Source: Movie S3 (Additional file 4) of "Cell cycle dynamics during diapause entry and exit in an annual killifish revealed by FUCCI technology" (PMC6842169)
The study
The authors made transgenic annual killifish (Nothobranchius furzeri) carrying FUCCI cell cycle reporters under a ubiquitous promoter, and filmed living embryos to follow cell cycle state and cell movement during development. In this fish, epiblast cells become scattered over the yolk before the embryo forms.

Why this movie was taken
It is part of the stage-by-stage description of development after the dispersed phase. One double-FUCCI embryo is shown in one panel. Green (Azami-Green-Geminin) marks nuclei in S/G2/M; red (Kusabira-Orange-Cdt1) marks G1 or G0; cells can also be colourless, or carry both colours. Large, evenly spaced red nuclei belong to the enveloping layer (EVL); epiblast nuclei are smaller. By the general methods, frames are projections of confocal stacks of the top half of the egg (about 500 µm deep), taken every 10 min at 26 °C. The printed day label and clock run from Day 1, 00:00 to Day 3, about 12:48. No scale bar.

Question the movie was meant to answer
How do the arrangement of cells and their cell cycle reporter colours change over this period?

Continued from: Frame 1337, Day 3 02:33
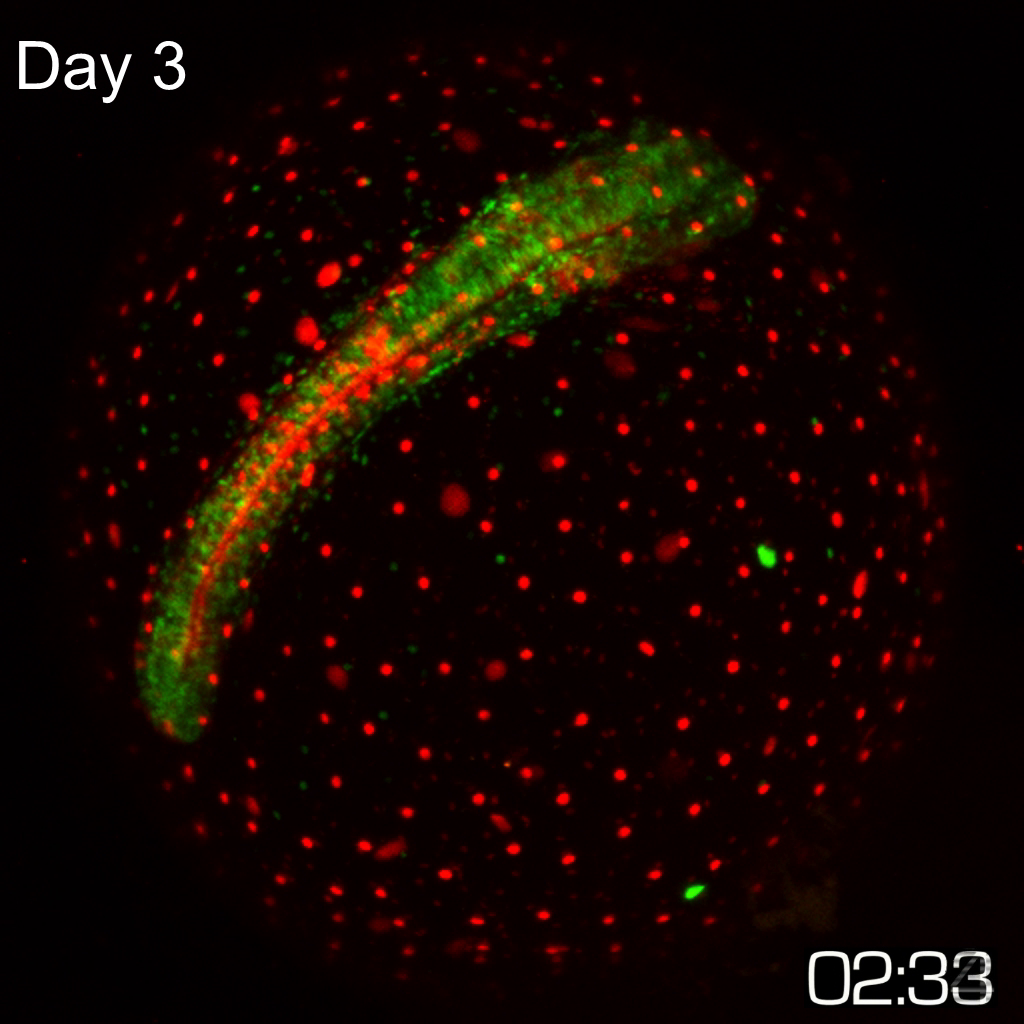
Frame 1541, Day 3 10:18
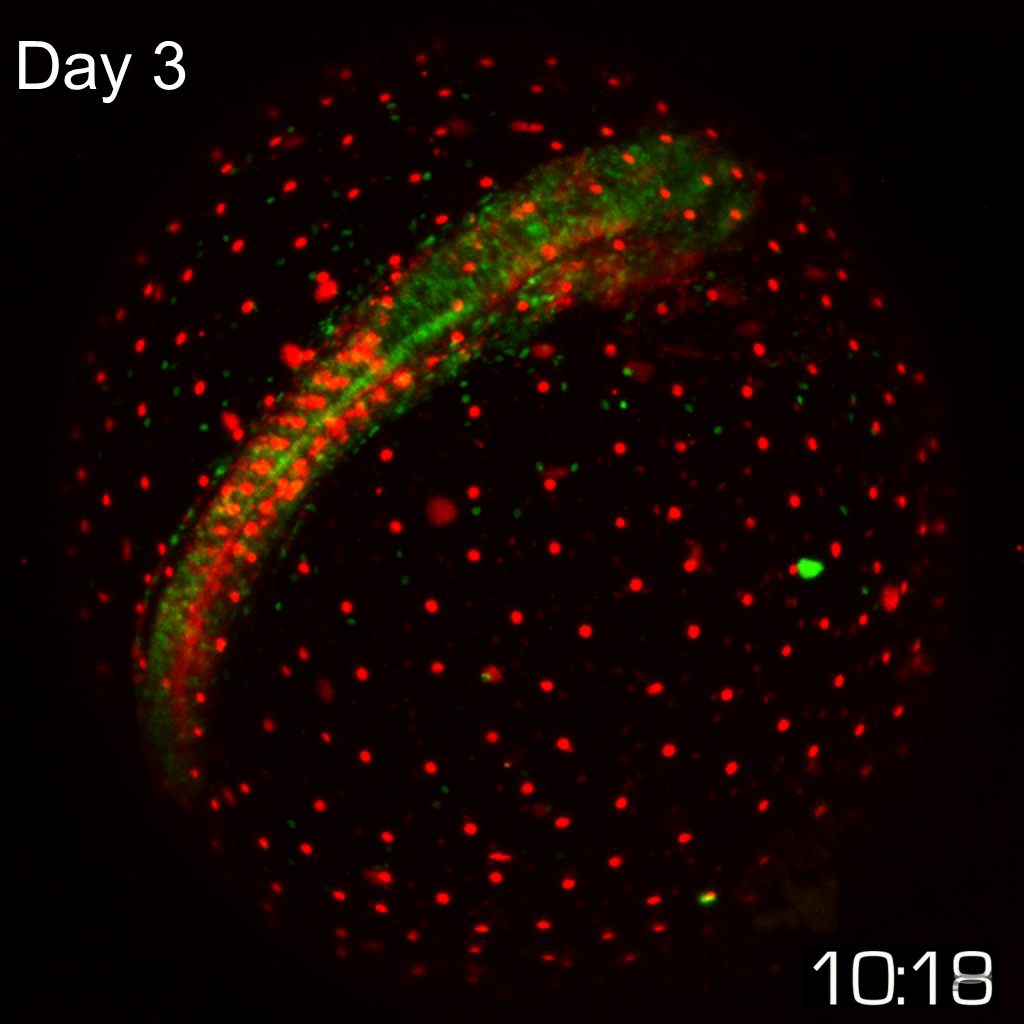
The embryo is consolidating its segments: the paired trunk blocks holding Cdt1 reporter become larger and brighter and stand apart from one another, and the series reaches further tailward by 10:18. On one flank they lengthen into oblique bars from about 08:50. This strengthens the somite reading, with some cells of each block pausing in G1 or leaving the cycle as muscle differentiates.

The midline switches reporter in head-to-tail order. The Cdt1-positive line fades between the forward blocks, and a narrow Geminin-rich strip takes its place, clear by about 07:47. The strip runs almost on the track of the old line and ends headward close to where that line ended, so notochord cells are probably passing from G1 into S. In zebrafish, notochord cells make this change before they form vacuoles, in a wave travelling tailward (PMC4256085). Cycling spinal cord condensing over the notochord could look similar. The line persists in the rear trunk.

The tail tip advances by somewhat less than one EVL nuclear spacing, dimming as it nears the egg's edge, where depth could hide reporter. Small Geminin-positive cells on the yolk beside the embryo become more numerous until about 07:40 and then decline; they may be emigrating mesoderm or neural crest. Geminin also weakens in the presumed forebrain.

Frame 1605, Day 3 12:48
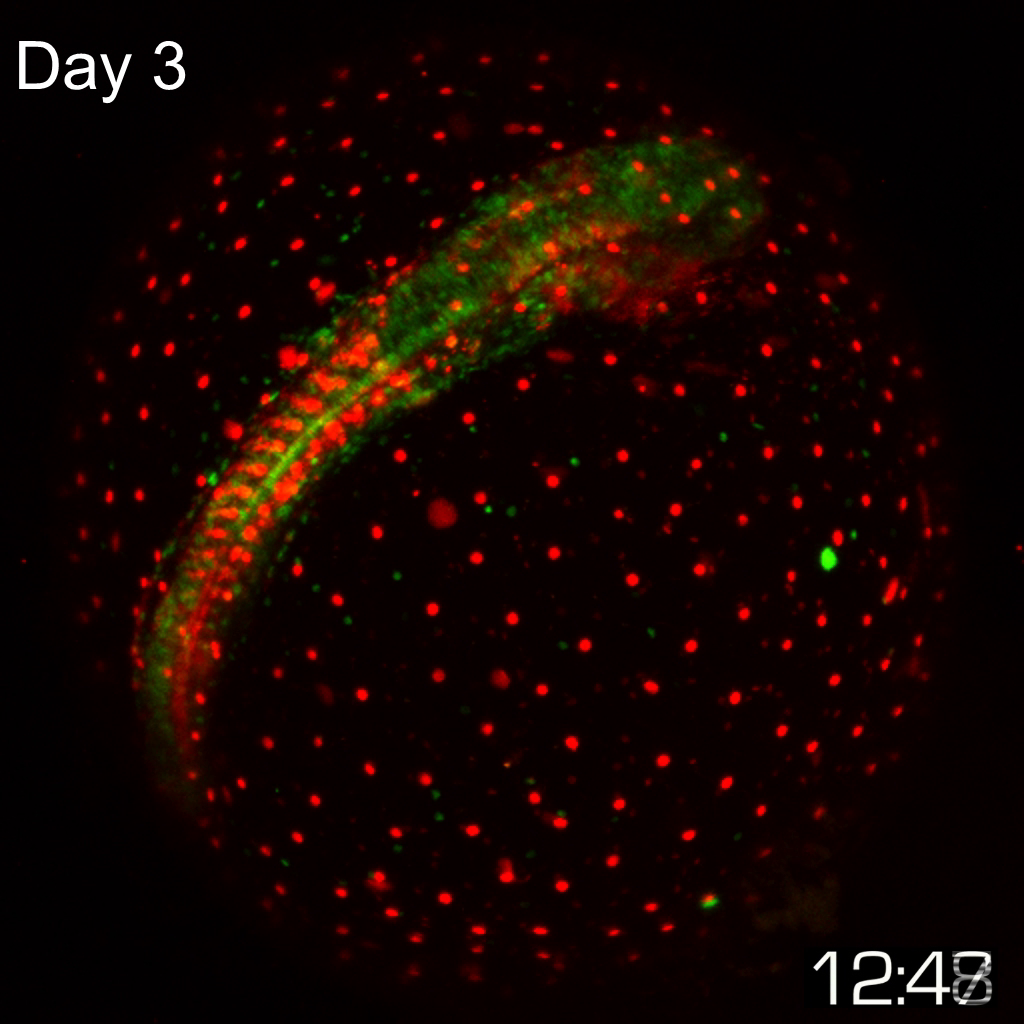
The embryo is sharpening its segments: on both flanks the trunk blocks holding Cdt1 reporter become more bar-like and are separated by clearer gaps, most distinctly by about 12:20, and the series shows more plainly toward the tail. This strengthens the somite reading. Paraxial cells probably become epithelial at new boundaries and align as early muscle, while many stay in G1 or have left the cycle.

Between the blocks, the narrow Geminin-positive strip extends tailward by about two further segments, and the Cdt1-positive line persists only behind its advancing end, near the tail. A front that moves tailward along one track fits notochord cells entering S phase in sequence, although a condensing spinal cord that still cycles is not excluded. The tail tip barely advances past its EVL neighbours, so patterning outpaces visible elongation, although growth around the egg's edge would be hidden.

Beside the presumed brain, Cdt1 reporter strengthens on one flank, perhaps in head mesoderm, while Geminin dims in parts of the neuroepithelium. The small Geminin-positive cells on the yolk become fewer still, through either reporter loss in G1 or movement. The EVL remains Cdt1-positive throughout.

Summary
The embryo builds its axis from epiblast cells dispersed between a resting EVL and the yolk. From Day 1 00:00 to 12:22, Geminin-positive cells gather, through temporary clusters, into a round disc. Symmetry breaks between about 14:03 and 15:47. Flanks then converge into a band by 17:35; convergence with extension makes a rod by 20:34 and a continuous narrow midline by Day 2 01:32. Crawling and cells wedging between neighbours probably drive this, but single paths could not be followed.

Cell cycle state diverges while the rod is still forming. Small Cdt1-positive cells, probably future notochord, appear along the midline behind the presumed tailbud by about Day 1 22:15, sharpen into a streak by Day 2 04:02 and lengthen behind a Geminin-rich tailbud, while the presumed brain stays largely Geminin-positive. Cdt1-positive cells spread into flanking tissue by Day 2 22:42 and form repeated paired blocks, probably somites, recognisable by about Day 3 00:40 and plain by 02:33. From about Day 3 07:47 a narrow Geminin-positive strip replaces the midline Cdt1 signal from head to tail, probably notochord cells entering S phase, although spinal cord above is possible. G1 in the midline may therefore be a pause, not a final exit.

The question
The movie answers this clearly for tissue-scale pattern and partly for cell cycle. Epiblast cells pass from scattered (Day 1 00:00) to disc (12:22), rod (23:11), elongated axis (Day 2 14:58) and segmented embryo (Day 3 12:48). Visible epiblast nuclei are almost all Geminin-positive during gathering and early convergence. Cdt1 reporter then appears along the midline (from about Day 1 22:15, strong at Day 2 14:58) and in paired trunk blocks (from about Day 3 00:40), while the EVL stays Cdt1-positive. Forward midline finally turns Geminin-positive (Day 3 07:47 to 12:48). Single cells are not tracked, colourless cells go uncounted, G1 and G0 look alike, and projection overlaps layers, so cycle length, permanent exit and some tissue identities remain unproven.

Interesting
1. The epiblast makes a dense core that peaks near Day 1 07:20, then loosens it into an even disc by 12:22 before the axis forms. Gathering and axis formation may be separate steps, perhaps with cells re-sorting or thinning in between. I am confident of the loosening, less of its meaning. Light-sheet tracking with cadherin or Nodal perturbation would test it.

2. Midline cells gain Cdt1 reporter about a day before paraxial blocks do, their line follows the tail tip, and Geminin later replaces it from head to tail on almost the same track. Zebrafish notochord cells also arise in G1 and then enter S in a tailward wave (PMC4256085), so the programme may be shared. I am sure of the order, moderately of notochord identity. Notochord and neural markers with optical sections and EdU pulses would test this.

3. Larger, bright Geminin-positive cells migrate over the yolk: some come into contact on Day 1, many stream out from both sides of the head between about Day 2 02:20 and 05:46 and then mostly fade, and one brightens between Day 2 18:50 and 22:42. They could be a separate migratory lineage, perhaps germ cells or macrophages, with long S/G2 or polyploidy. Migration is clear, identity a guess. Vasa and macrophage markers, photoconversion and DNA-content measurement would test it.

